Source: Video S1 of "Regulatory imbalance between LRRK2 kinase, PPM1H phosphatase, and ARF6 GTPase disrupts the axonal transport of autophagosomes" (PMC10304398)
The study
The authors film organelles in axons of cultured neurons and test how the Parkinson's-linked kinase LRRK2, the phosphatase PPM1H that opposes it, and the small GTPase ARF6 bear on axonal transport.

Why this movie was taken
It compares two genotypes of human iPSC-derived, NGN2-induced neurons (KOLF2.1J line), 21 days in culture. Top panel: isogenic wild type ("WT LRRK2"). Bottom panel: heterozygous knock-in of LRRK2-p.R1441H, a mutation that raises kinase activity. Each panel is a stretch of mid-axon, more than 300 µm from the soma and more than 100 µm from the axon tip. Greyscale is EGFP-LC3, a marker of autophagosomes, seen by spinning disk confocal at 1 frame per second. The clock (min:s) runs from 00:00 to 03:59. Scale bar 10 µm. Coloured arrowheads presumably mark individual vesicles; their key, and which end of the axon faces the soma, are not given.

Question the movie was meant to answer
How do LC3-labelled vesicles behave along the axon in each genotype, and do the two genotypes differ?

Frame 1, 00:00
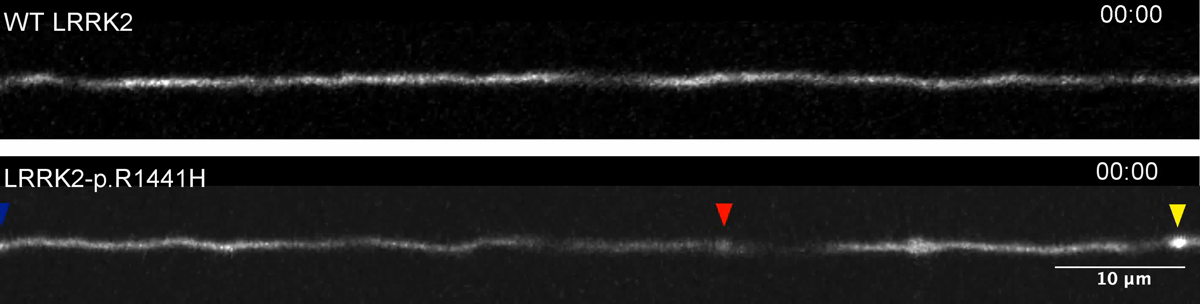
Each panel is a stretch of mid-axon, a conduit for autophagosomes on their way to being degraded. Work in other neurons shows that autophagosomes form mainly in the distal axon and at presynaptic sites, wrapping worn proteins and organelles in membrane that carries lipid-linked LC3. Dynein then hauls them along microtubules toward the soma, in long and mostly one-way runs, while they fuse with lysosomes and acidify. Kinesin rides on the same vesicles, so a set of motor adaptors must favour dynein and hold kinesin off. LRRK2 phosphorylates RAB GTPases that recruit the adaptor JIP4, and PPM1H removes those phosphates. JIP4 switches kinesin on unless ARF6 binds it and turns it toward dynein instead (PMC12312394). The experiment asks whether an overactive LRRK2 upsets this balance; pausing or reversing vesicles would suggest that it does.

At the start, most EGFP-LC3 in both axons is spread along the shaft, probably as the soluble cytosolic pool. The wild-type axon holds no distinct autophagosome yet. The R1441H axon already carries one compact, intense LC3 punctum near one end, very likely an autophagosome, a much fainter marked spot mid-stretch, and a third marked spot only just showing at the opposite edge. A broader unmarked thickening may be a varicosity filled with soluble LC3. One still frame cannot show motion, and a difference in vesicle number between two single axons may be chance.

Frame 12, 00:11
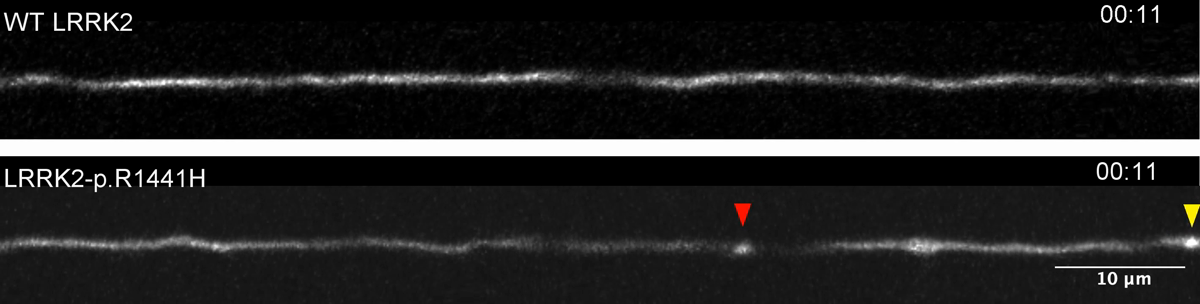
Both marked LC3 vesicles in the R1441H axon sit still for several seconds and then move, as cargo does when its motors pull only intermittently. The faint mid-axon spot holds until about 00:06, then advances roughly 1.5 µm in two short steps with a halt between them. It now stands out as a compact punctum, so it is very likely an autophagosome; its brightening more probably reflects better focus than newly added LC3. The intense vesicle stays put until about 00:09, then covers about 1 µm within two seconds toward the same end, a speed typical of microtubule motors.

The unmarked thickening has not moved, which supports a varicosity. Dynein and kinesin remain equally possible as the pulling motor, because the soma's side is unknown. Halting fits an unsettled motor balance, but a microtubule end or an obstacle could also stall a vesicle. The wild-type axon still carries no distinct autophagosome, so it offers no motion to compare.

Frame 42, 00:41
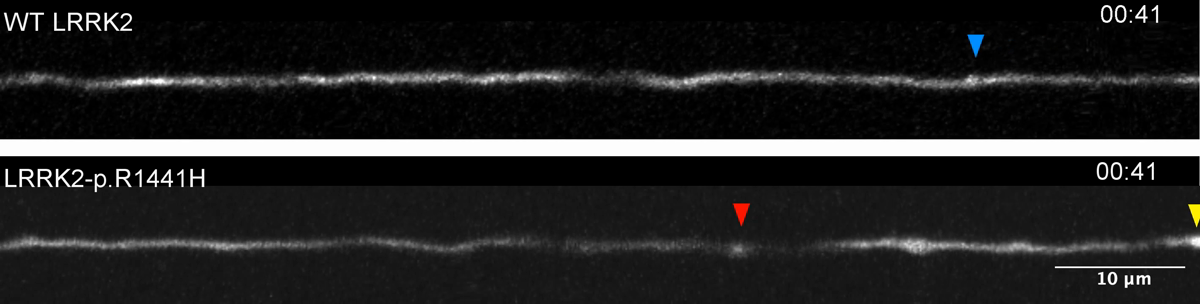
The wild-type axon now transports its first distinct LC3 vesicle, very likely an autophagosome, in a processive run. A compact punctum absent at 00:32 enters at one end at 00:33, and by 00:41 it is about 15 µm further in, an average of roughly 1.9 µm/s. It slows to about 1 µm/s from 00:36 to 00:39 and then picks up again without reversing. That is brisk for an autophagosome but within the range of microtubule motors, so one motor type is probably pulling with little opposition. Dynein is the likely one, though the soma's side is unknown.

In the R1441H axon, the mid-axon vesicle shifts back and forth by about 1 µm and ends close to where it started. This is consistent with dynein and kinesin pulling in turn, but a tethered vesicle jostled by its surroundings could look similar. The intense vesicle shifts about half a micrometre by 00:16, then stays at the edge of view, so its motion can no longer be followed reliably. The contrast is what overactive LRRK2 would predict, but it rests on very few vesicles.

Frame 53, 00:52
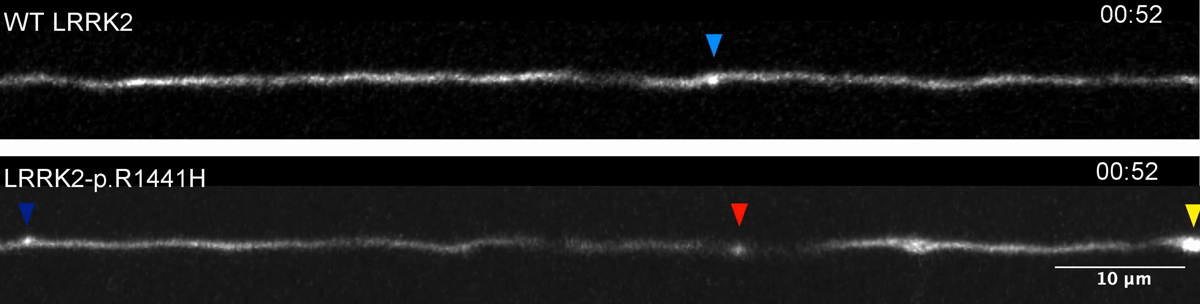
The wild-type autophagosome continues its one-way run and then slows almost to a halt, so its motors are losing their grip or meeting resistance. It covers about 20 µm in 11 s without reversing, at close to 3 µm/s until about 00:46, then drops to roughly 0.5 µm/s by 00:50 to 00:52. That early speed is fast for an autophagosome, though motor teams in neurons can reach it. A microtubule end, an obstacle or a briefly engaged opposing motor could each cause the slowing. The punctum sharpens as it slows, probably because it smears less during each exposure, not because it gains LC3.

In the R1441H axon, the mid-axon vesicle wavers by about a micrometre. The intense one holds at the edge until 00:51; at 00:52 the LC3 signal there jumps within one second to more than this vesicle gave when wholly in view at the start, so a second vesicle may be arriving beside it. Another LC3 punctum, probably the spot first marked at the opposite edge, enters there around 00:50 and advances roughly 2 µm by 00:52, so this axon can still move cargo. Slowing in wild type and movement in the mutant both soften the earlier contrast.

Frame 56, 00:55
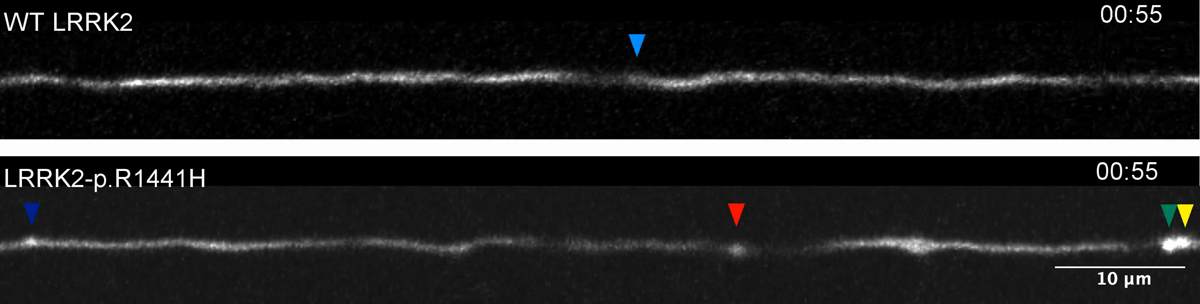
The wild-type autophagosome was only pausing: its motors re-engage and carry it on in the same direction. It creeps less than 1 µm to 00:53, then covers nearly 3 µm and about 2.5 µm in the next two seconds, becoming hard to distinguish from the shaft by 00:55, probably because fast motion smears it. Resuming without reversal suggests a brief obstacle or detachment rather than sustained opposition from the other motor.

In the R1441H axon, a second autophagosome has most likely come in from beyond the view and drawn alongside the intense one. The LC3 signal shifts inward from the edge by about 1 µm and by 00:55 resolves into two puncta roughly 1 µm apart. Together they hold about a third more LC3 signal than the single vesicle did when it was wholly in view at the start, which makes fission, or a pair pulled apart, less likely. The newcomer at the opposite end advances about 0.4 µm, then halts, and the mid-axon vesicle barely moves. Mutant motility thus remains short and interrupted, though in very few vesicles.

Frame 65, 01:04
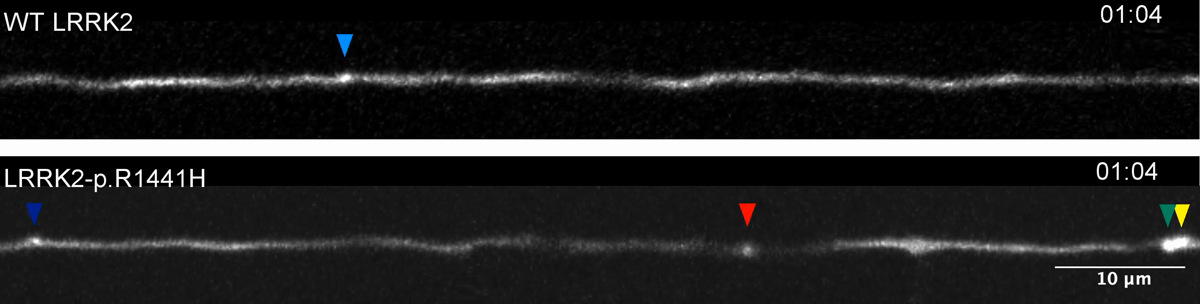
The wild-type autophagosome holds its one-way run, covering about 23 µm in 9 s without reversing. The motors still change pace: it averages over 3 µm/s to 00:58, falls to roughly 1.4 µm/s by 01:00, then recovers to 2 to 3 µm/s. Its punctum becomes distinct again around this slower spell, supporting smearing rather than LC3 loss as the reason it faded. Such quick recovery suggests that one motor type dominates, probably dynein, and that the obstacles are brief.

In the R1441H axon, the mid-axon vesicle slips back by about half a micrometre to 01:02, then moves roughly 1 µm the opposite way by 01:04. That second step is directed enough to favour motors over passive jostling, and the reversal fits alternating dynein and kinesin, although a flexible tether remains possible. The paired vesicles spread slightly at 00:56, then close to about 1 µm again, so they have not truly parted and may be attached. The newcomer stays essentially parked.

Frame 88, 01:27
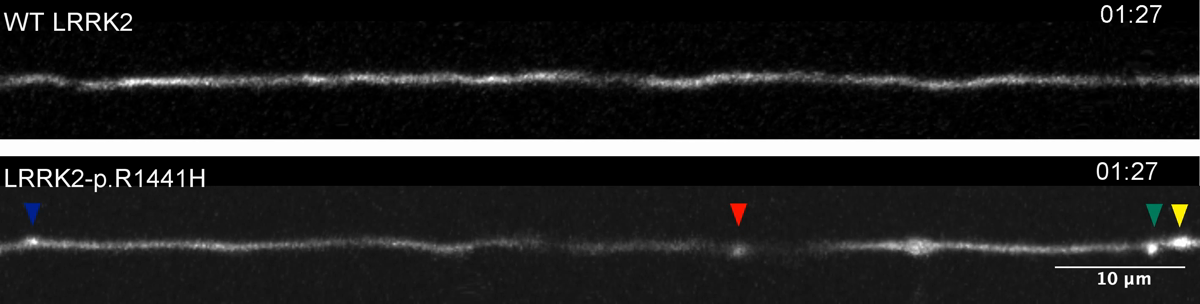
The wild-type autophagosome completes its passage through this stretch, covering the last 26 µm or so in 15 s and leaving by about 01:19. Its motors still vary in pace, from about 2.2 µm/s at first to 1.3 µm/s up to 01:12, then 1.6 to 1.9 µm/s. It crossed some 90 µm in about 45 s without a visible reversal, so one motor type, probably dynein, kept control throughout.

In the R1441H axon, the paired vesicles draw slightly closer until 01:19, then the inner one pulls away to leave a clear gap of about 2 µm by 01:27, while its partner stays put. They are therefore probably two separate autophagosomes, which weakens my suggestion that they were attached. The mid-axon vesicle shifts about 1 µm one way by 01:08, back by 01:16, and out again by 01:27. Repeated reversals fit alternating dynein and kinesin, though a swinging tether could look the same. The newcomer stays essentially parked.

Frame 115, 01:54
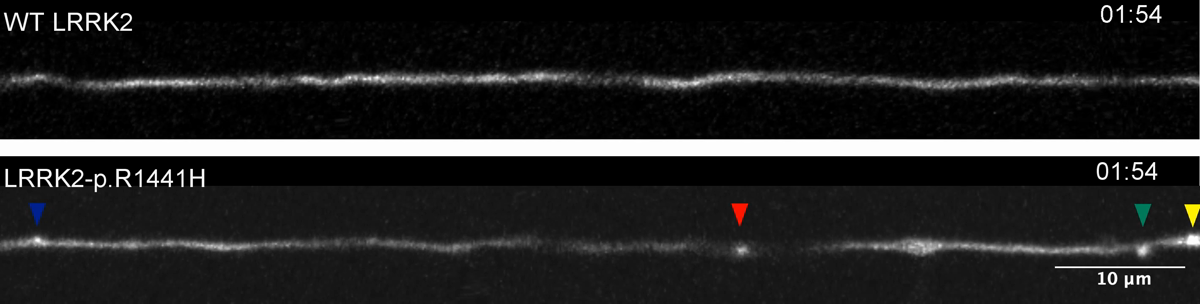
In the R1441H axon, the two paired autophagosomes move apart in opposite directions, so the gap between them widens from about 2 to nearly 4 µm. The inner one creeps about 0.7 µm inward by 01:40 and then stalls. Its partner holds until about 01:36, then jerks roughly 1 µm toward the edge of view, slipping back briefly around 01:50. These opposite moves in one short stretch strengthen the case for two independent vesicles. They also argue against whole-axon drift, and probably reflect different motors winning on each vesicle.

The mid-axon autophagosome swings out by nearly 1 µm by 01:32, returns past its start by 01:50, then recovers about half a micrometre, ending almost where it began. Motors are spending effort without delivering cargo, although a flexible tether still fits. The newcomer stays parked.

No distinct autophagosome enters the wild-type axon, so its evidence still rests on one vesicle. The mutant axon's fuller view partly reflects cargo that lingers.

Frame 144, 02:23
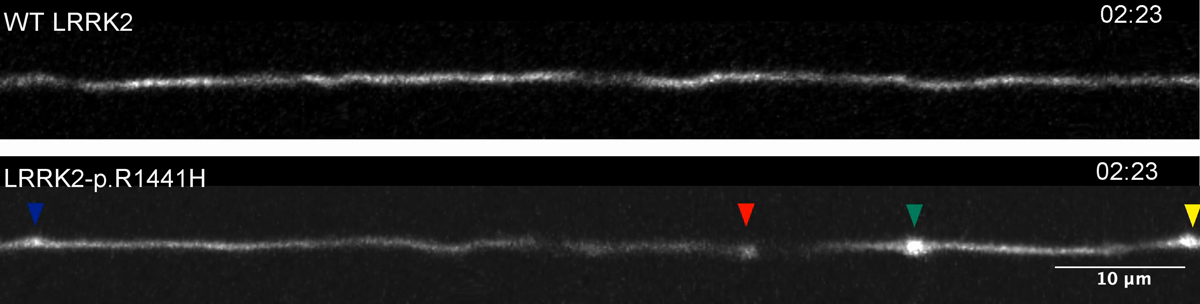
In the R1441H axon, the inner autophagosome of the former pair breaks out of its long stall and makes a long run, broken by one pause. It creeps only about half a micrometre by 02:08, then covers about 17 µm in 15 s in one direction. It moves at roughly 1.1 µm/s to 02:15, creeps only about 1 µm by 02:19, then speeds up to about 2.5 µm/s around 02:20 to 02:22, as fast as the wild-type vesicle in its quicker phases. One motor type has probably gained control, so overactive LRRK2 has not disabled this vesicle's motors. My description of mutant motility as short and interrupted is therefore too broad, though the run does falter once. The punctum brightens as it joins the shaft, more likely through better focus than LC3 gain, though fusion with another vesicle is possible. It now coincides with the varicosity; one frame cannot tell whether it will stop.

Its partner stays at the edge, so the two vesicles are clearly independent. The mid-axon autophagosome slips about 0.6 µm by 02:08, reverses by roughly 1 µm by 02:13, then holds, while the newcomer remains parked. The wild-type axon still carries no distinct autophagosome.

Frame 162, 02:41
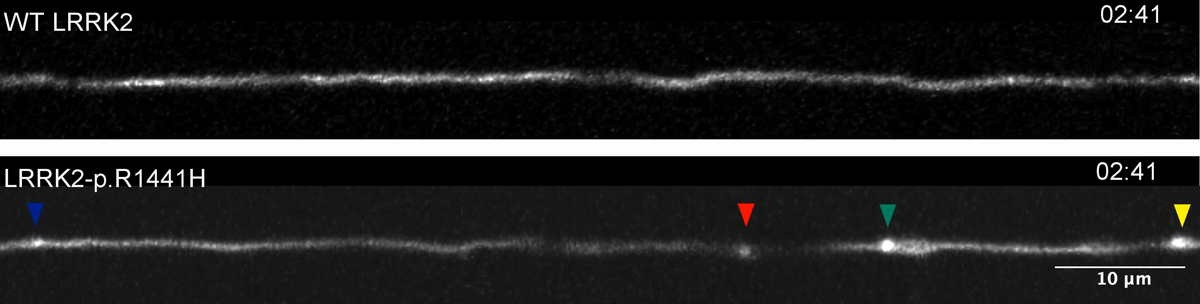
In the R1441H axon, the running autophagosome loses its momentum at the varicosity, so its sustained run ends as a stall. It creeps about 0.7 µm to 02:26, advances another 1.3 µm or so to the varicosity's edge by 02:29, then stops. It slips back about half a micrometre by 02:38 and recovers by 02:41. The varicosity hardly moves meanwhile, so axon drift does not explain this. Opposing motors may have engaged, but sparse or disordered microtubules, or crowding at the swelling, could also hold it.

The vesicle separates as a compact, intense punctum and leaves the granular thickening behind. Overlap with that LC3 pool therefore contributed to its brightness at 02:23, and fusion there looks less likely.

Its former partner moves inward by about 0.8 µm in small steps, so it is not anchored. The mid-axon vesicle and the newcomer stay essentially still. The wild-type axon still carries no distinct autophagosome for comparison.

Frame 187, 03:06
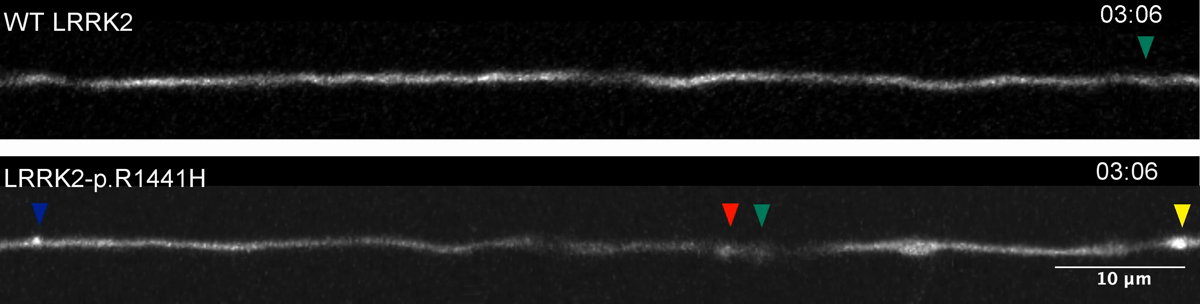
In the R1441H axon, the running autophagosome escapes its stall beside the varicosity, so the halt I described as ending its run was only a pause. It creeps about 0.7 µm to 02:45, covers nearly 4 µm by 02:49, pauses for about 2 s, then moves on at roughly 0.7 µm/s. It halts from about 02:56 to 03:04, then gains another 2 µm. It advances about 10 µm without an evident reversal, so one motor type probably keeps control but repeatedly loses grip or meets obstacles.

Its LC3 signal fades sharply where the shaft also dims, so this is more likely poor focus than LC3 loss.

The mid-axon vesicle holds while the runner waits about 3 µm away, and both then step 1 to 1.5 µm the same way within the same second, at 03:05. Attachment, crowding or local axon movement could explain this, as could coincidence. The newcomer and former partner barely move.

In wild type, a faint LC3 spot shows at one end at 03:05 and blurs again by 03:06, so a second vesicle is probably entering but is not yet distinct enough to call an autophagosome.

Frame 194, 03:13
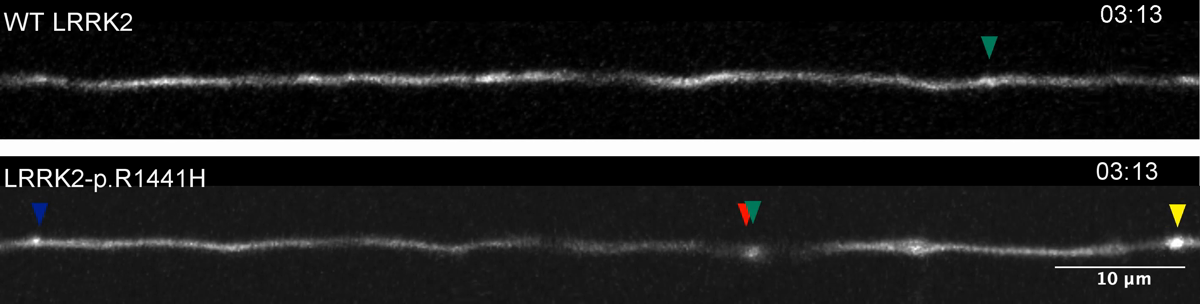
The wild-type axon sends through its second vesicle, now confirmed as a distinct LC3 punctum and very likely an autophagosome. It makes another processive run, covering about 12 µm in 7 s without reversing. Its pace varies from about 1 to 3 µm/s, so one motor type, again probably dynein, dominates despite brief resistance. The first vesicle's smooth passage was therefore not unique, though two vesicles in one axon remain thin evidence.

In the R1441H axon, the running autophagosome stalls again while the mid-axon vesicle reverses, moving about 1.5 µm toward it by 03:10. This closing gap argues against whole-axon drift, and against the mid-axon vesicle simply being pushed ahead. It fits a switch of motors, or recoil on a tether. The two then overlap too closely to resolve, and their joint signal jogs by less than 1 µm each way. They may be docked, fusing or merely side by side; only later separation could distinguish these. The former partner shifts slightly and the newcomer stays parked.

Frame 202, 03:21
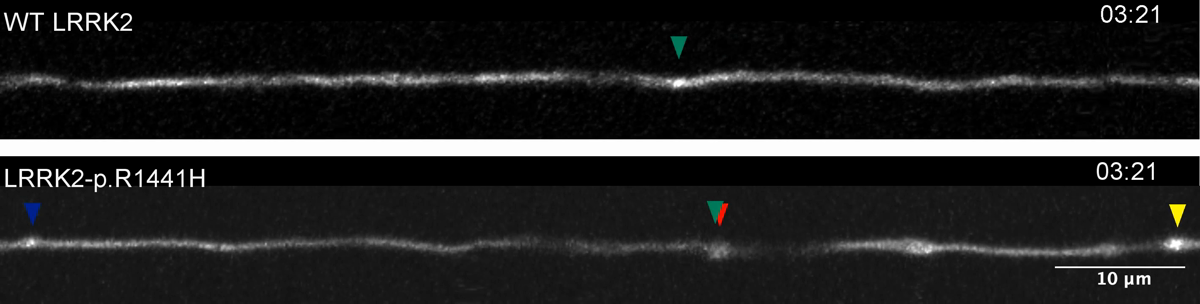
The wild-type axon keeps its second autophagosome in a fast, one-way run, covering about 24 µm in 8 s, close to 3 µm/s, without reversing. It eases to roughly 2 µm/s around 03:18, then regains speed, so one motor type, probably dynein, still dominates as it did for the first vesicle.

In the R1441H axon, the two overlapping autophagosomes now travel together, creeping about 2.7 µm in the runner's original direction in uneven steps, at roughly a tenth of the wild-type pace. The varicosity and shaft hold still, so this is transport rather than axon drift. Shared movement favours docking or a common motor team over chance overlap, but fusion remains unproven because their order cannot be resolved reliably. Their LC3 signal is brightest and most compact around 03:16 to 03:17, then turns diffuse, more likely through changing overlap or focus than LC3 gain and loss.

The newcomer slips back about half a micrometre by 03:16, and the former partner stays put.

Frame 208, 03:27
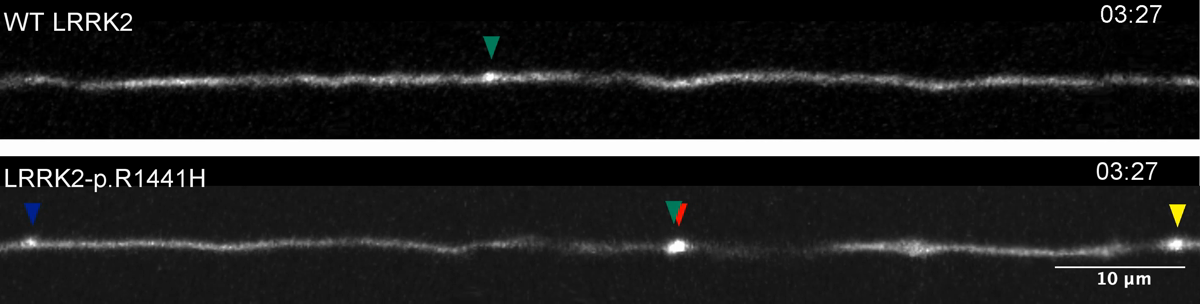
In the R1441H axon, the joined autophagosomes keep moving together and gain pace, advancing about 3 µm in small forward steps without an evident reversal. That is roughly 0.5 µm/s, faster than in the previous interval. Having now shared nearly 6 µm of travel, they are more likely docked or fused than merely side by side, with one motor type gaining the upper hand. Their diffuse LC3 signal condenses into one intense punctum from about 03:25. This reversal of the earlier blurring supports changing focus or overlap rather than LC3 gain, and a single compact spot cannot prove fusion, because two vesicles this close would look the same.

The wild-type autophagosome covers about 14 µm in 6 s, still without reversing. It varies from about 1 to 3.5 µm/s, slowing around 03:26 and recovering within a second, so its dominant motor, probably dynein, again overcomes only brief resistance. The mutant axon's other two vesicles remain essentially parked.

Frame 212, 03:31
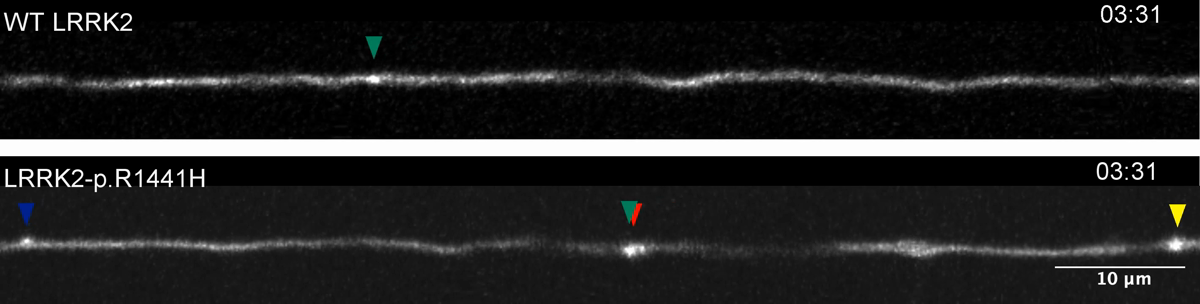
In the R1441H axon, the joined autophagosomes gain speed again, so one motor type is pulling the pair more effectively. They creep under 1 µm to 03:29, then cover about 2.6 µm in the next two seconds, at 1.2 to 1.4 µm/s and without reversing. That approaches the slower phases in wild type, so progress in this mutant axon is irregular rather than impossible.

As they speed up, their compact LC3 signal dims and spreads, and by 03:31 it shows a brighter leading part and a weaker trailing one, under 1 µm apart. This hints at two docked vesicles still distinct rather than one fused compartment, although smearing during fast movement could stretch a single vesicle similarly. The newcomer slips back about 0.4 µm around 03:29; the former partner stays put.

The wild-type autophagosome continues one way for about 9 µm, peaking near 3.7 µm/s before easing to 1.4 µm/s. Its dominant motor, probably dynein, meets some resistance but does not yield.

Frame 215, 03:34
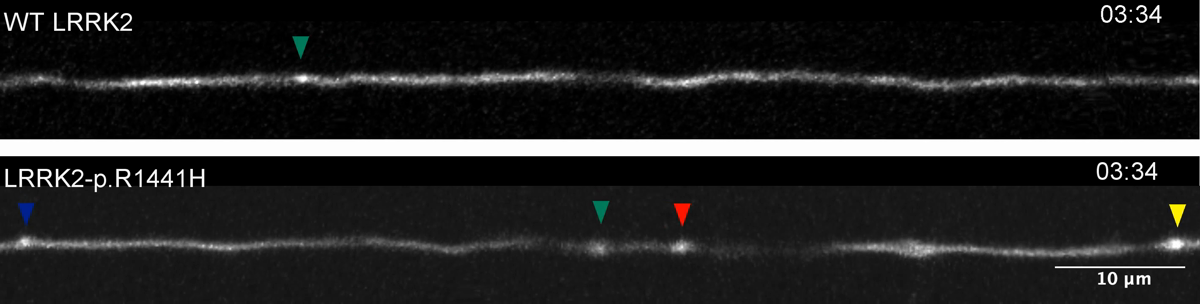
In the R1441H axon, the joined autophagosomes split and head opposite ways, so they were most likely docked rather than fused; splitting of a briefly fused compartment is the less likely alternative. The leading one continues about 1.1 µm/s in the pair's direction until 03:33, then almost halts. The trailing one reverses toward the varicosity at roughly 1 µm/s, opening a gap of over 6 µm by 03:34. Opposite, steady travel while the varicosity holds still argues against axon drift and fits dynein winning on one vesicle and kinesin on the other, with tether recoil now less likely. My reading that one motor type had control of the pair held only until 03:31. Which vesicle is the original runner stays uncertain, because they overlapped. The other two mutant vesicles stay parked.

The wild-type autophagosome covers nearly 6 µm without reversing, regaining speed from about 1.4 to over 2 µm/s, so its dominant motor, probably dynein, recovers again.

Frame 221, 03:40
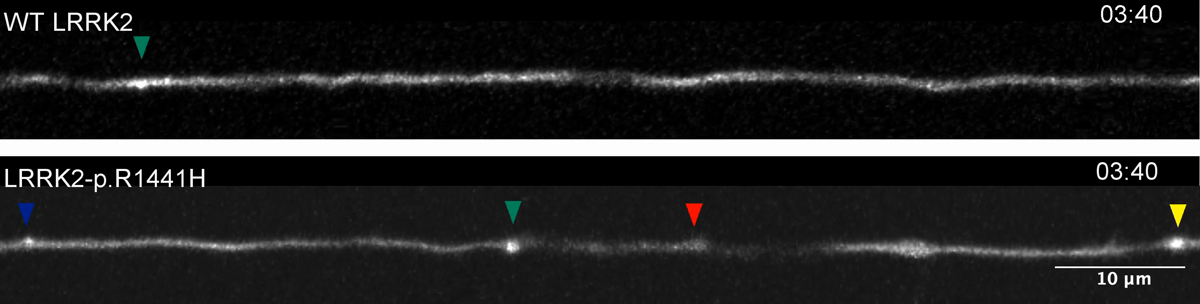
In the R1441H axon, the two separated autophagosomes now behave quite differently, which strengthens the case that they were docked rather than fused. The leading one regains its pull: it creeps about 1 µm to 03:36, accelerates to a peak near 2.6 µm/s around 03:38, then almost halts by 03:40, having gained nearly 7 µm without reversing. This burst reaches wild-type speed, so overactive LRRK2 has not made this vesicle's motors intrinsically slow; sustaining the pull seems harder. Its LC3 signal smears while fast and condenses as it slows.

The trailing autophagosome makes only about 1 µm more toward the varicosity by 03:35, then stops, so its reversal was brief. Its signal also fades, but the surrounding shaft is dim, making poor focus likelier than LC3 loss. The gap is now about 14 µm. The other two vesicles remain essentially parked.

The wild-type autophagosome covers about 12 µm without reversing, easing from 3 to about 1 µm/s by 03:38 before recovering to over 2 µm/s, again consistent with one dominant motor, probably dynein.

